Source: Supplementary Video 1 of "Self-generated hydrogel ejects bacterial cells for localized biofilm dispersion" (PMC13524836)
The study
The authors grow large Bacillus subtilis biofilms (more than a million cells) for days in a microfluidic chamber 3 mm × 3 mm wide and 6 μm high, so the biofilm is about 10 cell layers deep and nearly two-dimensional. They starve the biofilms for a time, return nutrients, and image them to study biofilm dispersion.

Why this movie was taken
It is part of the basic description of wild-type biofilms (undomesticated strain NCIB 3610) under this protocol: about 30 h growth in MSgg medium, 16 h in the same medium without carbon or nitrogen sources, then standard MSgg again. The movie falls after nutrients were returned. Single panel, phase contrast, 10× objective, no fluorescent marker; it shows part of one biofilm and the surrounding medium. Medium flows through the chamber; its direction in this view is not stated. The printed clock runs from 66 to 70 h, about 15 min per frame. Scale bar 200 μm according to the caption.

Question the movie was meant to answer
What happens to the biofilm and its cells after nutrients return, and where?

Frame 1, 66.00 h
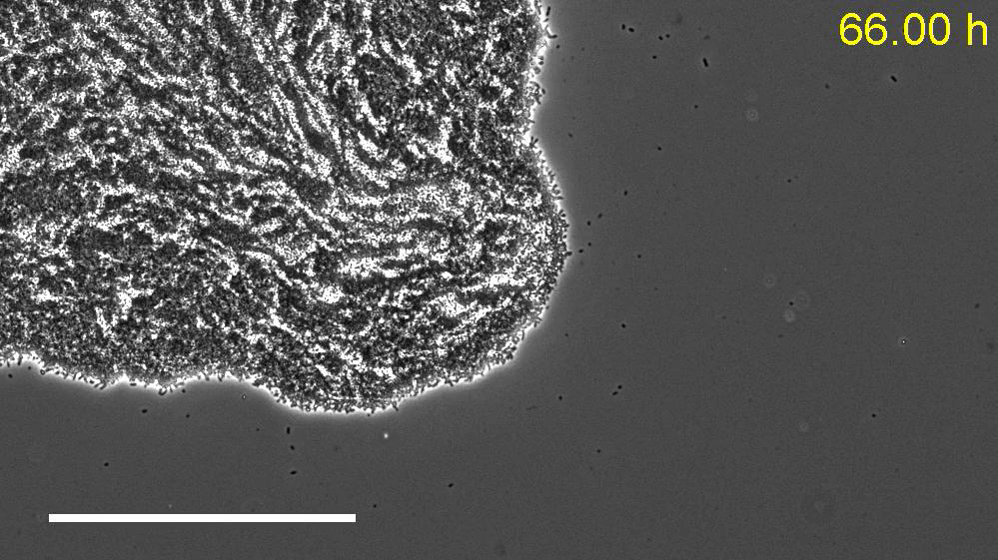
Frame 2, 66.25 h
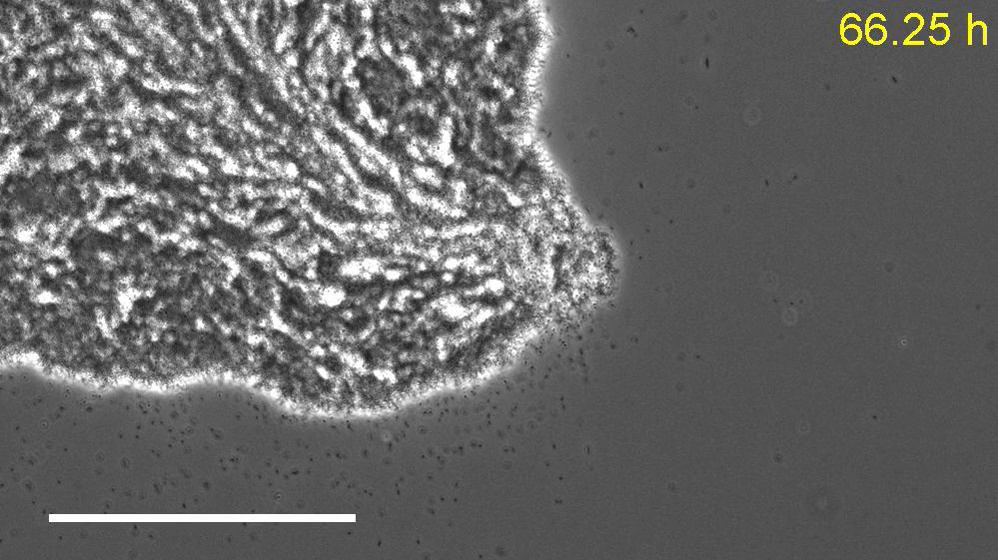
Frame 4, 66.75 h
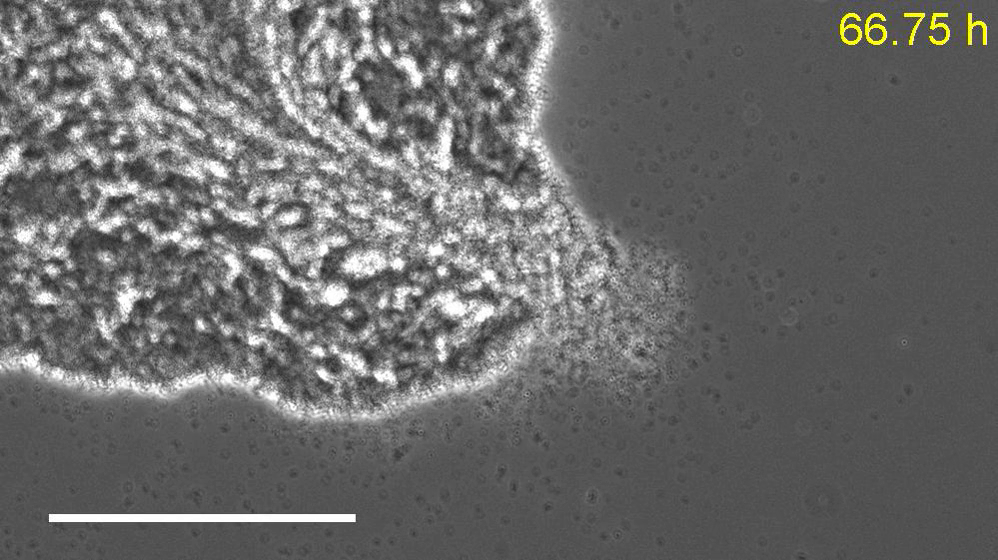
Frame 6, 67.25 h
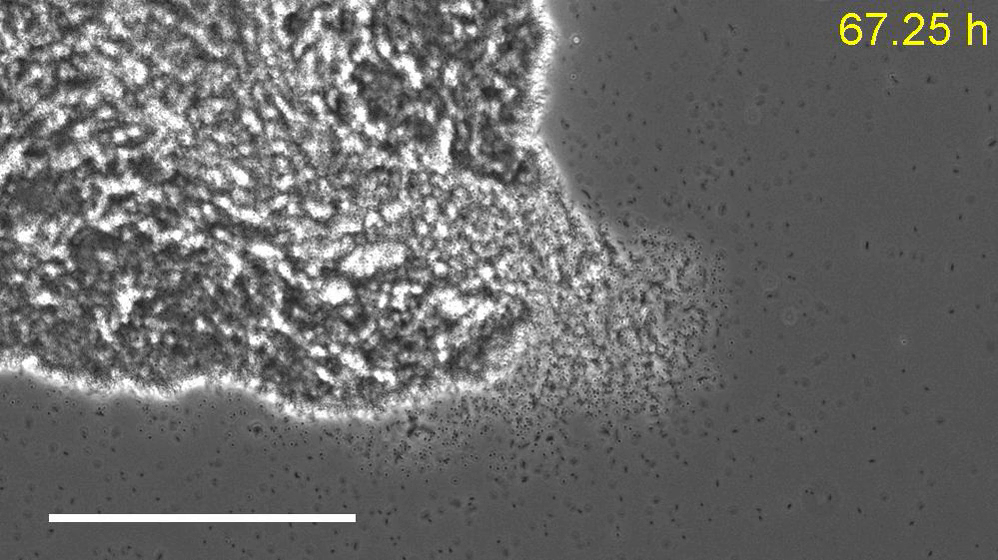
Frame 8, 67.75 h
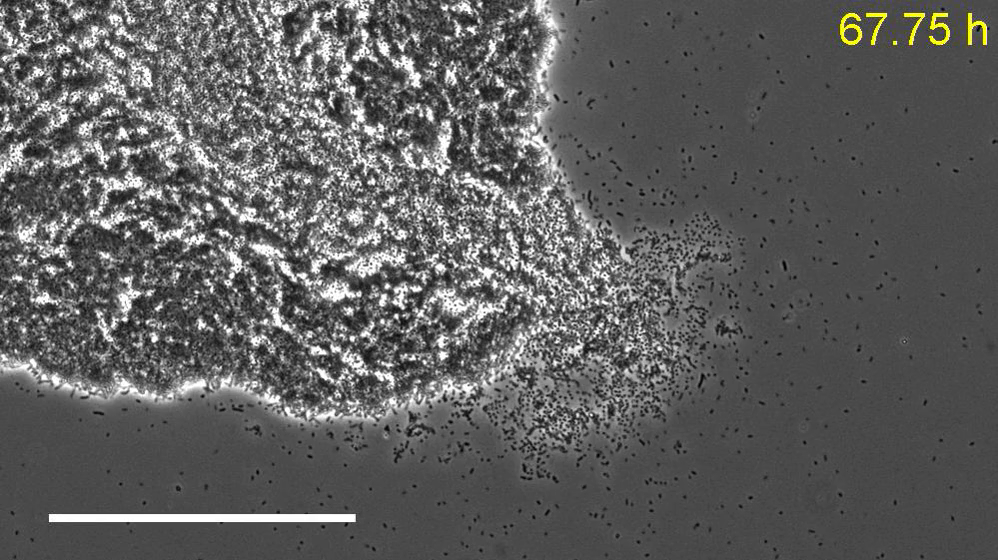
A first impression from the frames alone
The exit path is already marked by curved, aligned bands before the border opens. Seen: at 66.00 h, with the border still continuous, long bands in the interior curve toward the part of the lobe that opens by 66.25 h. The region that later rearranges largely follows these bands, and the flanks beside it have a different, blotchier texture. Inference: the mobile domain and its outlet were probably laid down earlier, as a motile-cell domain, a low-matrix seam or a slow pre-flow, so the breach would expose an existing channel rather than create one. One pre-breach frame cannot separate these.

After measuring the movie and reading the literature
Curved bands loosely foreshadow the biofilm's exit path
In one biofilm, curved stripes already run toward the exit before cells burst out, and inner material at first moves along them. But they predict the escape route only weakly, fade near the outlet and vanish as escape proceeds, so they are probably not the escaping cells' own signature.

When nutrients return to a starved Bacillus subtilis biofilm, cells leave through a local river. The first reader noticed that one frame earlier, with the border closed, curved bands already pointed to the future exit, and proposed that the breach exposes an existing channel. Everything here rests on one biofilm, one breach and one pre-breach frame; no reporter and no earlier image exist for this field.

The bands are real, but their match to the exit path is loose. Of eight strongly oriented patches in frame 1, three lie mainly in the later tract and five in flanks that never open. Shifted or mirrored tracts fit as well in 18-25% of placements, and band coherence predicts the tract no better than brightness does (AUC 0.66 against 0.73). The bands fade near the outlet. In their favour, the largest patch is 72% within the tract, and coherence is higher inside, 0.40 against 0.32.

Motion is more telling. In the first 15 minutes most of the later tract is already rearranging while the flanks stay locked (local correlation 0.34 against 0.97; AUC 0.92). Of 108 trackable windows, 78 move within 20 degrees of the local band; shifted controls do as well in 2.6% of cases. But 100 of these lie upstream, and the eight nearer the outlet move at 68 degrees. Defocus does not explain this, since the flanks share it. The bands then fade.

A mobile domain with nearly fixed sides therefore probably preceded the breach, though both appear within the same 15-minute gap. Video 2 agrees in another biofilm: the motile reporter holds one sector from its first frame while it lengthens, but that sector is near the border from the start. Motile regions there are fine-grained in phase contrast, with low coarse contrast, so the bands are more likely bundle material drawn out by growth or slow extrusion than the motile cells themselves. Cause is untested.

The source paper already holds the central idea: motile cells lie inside before starvation, and its model starts with a motile plume aimed outward. Aligned bundles are known in this species (PMC6533293, PMC4403855). I found no report of bands preceding a breach, but article figures were unavailable; the supplements add nothing. What remains is a test: image the hours before 66 h with both reporters in many biofilms and ask whether band orientation forecasts the exit better than motile-domain position alone.

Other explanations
The first three overlap; figures are rough judgements.
1. Ordinary growth-made bundle alignment, only loosely linked to the exit (about 30%). For: 5 of 8 coherent patches are in flanks; mask nulls 18-25%; weak near the outlet; aligned B. subtilis bundles known without dispersal (PMC6533293, PMC4403855). Against: largest patch mostly in the tract; early upstream motion follows bands (shift null 2.6%).
2. Pre-flow: bands are streamlines of extrusion begun before 66 h (about 30%, can hold together with the best explanation). For: motion along bands at once; frame 1 is about 20 h after nominal nutrient return; loose cells already in the medium. Against: closed border; no earlier frame.
3. Bands guide the flow as an easy direction (about 8%). For: 12 v 31 deg upstream. Against: flow making the bands gives the same geometry; outlet half untracked or off-axis (68 deg, 8 windows); later intervals 10-29 deg, at or near the shuffled value in the last (21 v 21).
4. A weak border alone sets the exit (about 10%). For: lower edge brightness at the outlet in frame 1 (0.60 v 0.76; crude, peak often at the search limit). Against: a long tract mobilises in the same 15 min.
5. Focus or registration artefact (<3%): flanks keep 0.97-0.99 correlation.

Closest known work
Nearest: PMC13524836 (source; opened). Same movie; ejection of interior motile cells, with a motile plume assumed beforehand. Left as new: only that phase-contrast bands are oriented along the upstream part of the path in the one frame before breach.
PMC6533293 (opened, passages): aligned bundles and domains in growing chaining B. subtilis biofilm; differs in agar, hag mutants, no dispersal outlet.
PMC4403855 (opened, passages): aligned matrix-cell 'van Gogh bundles' pushing out at colony edges; differs in sliding colonies, no motile-cell breach.
PMC10661151 (opened, passages): hag rises as tapA falls in submerged biofilm, capB-E late; no channel or alignment claim.
Search listing only, not opened: PMC12934947 (swelling gel in B. subtilis biofilms).

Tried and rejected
Bands as the texture of the motile domain: not the best reading. Flanks as a distinct non-oriented texture: only partly true; flanks hold 5 of 8 coherent patches and the upper flank is oriented (68 deg, R 0.68). Band contrast as predictor: AUC 0.54. Coherence as a better predictor than brightness: no. Motion along bands over the whole tract: narrowed to upstream. Video 5 as a band control: segmentation first returned no pixels; repeated, coherence 0.24-0.26, below this movie's tract and flanks, but a different, unstarved, younger strain. Registration of all frames to frame 1 failed from frame 14 (spurious 18-20 px); consecutive shifts used.

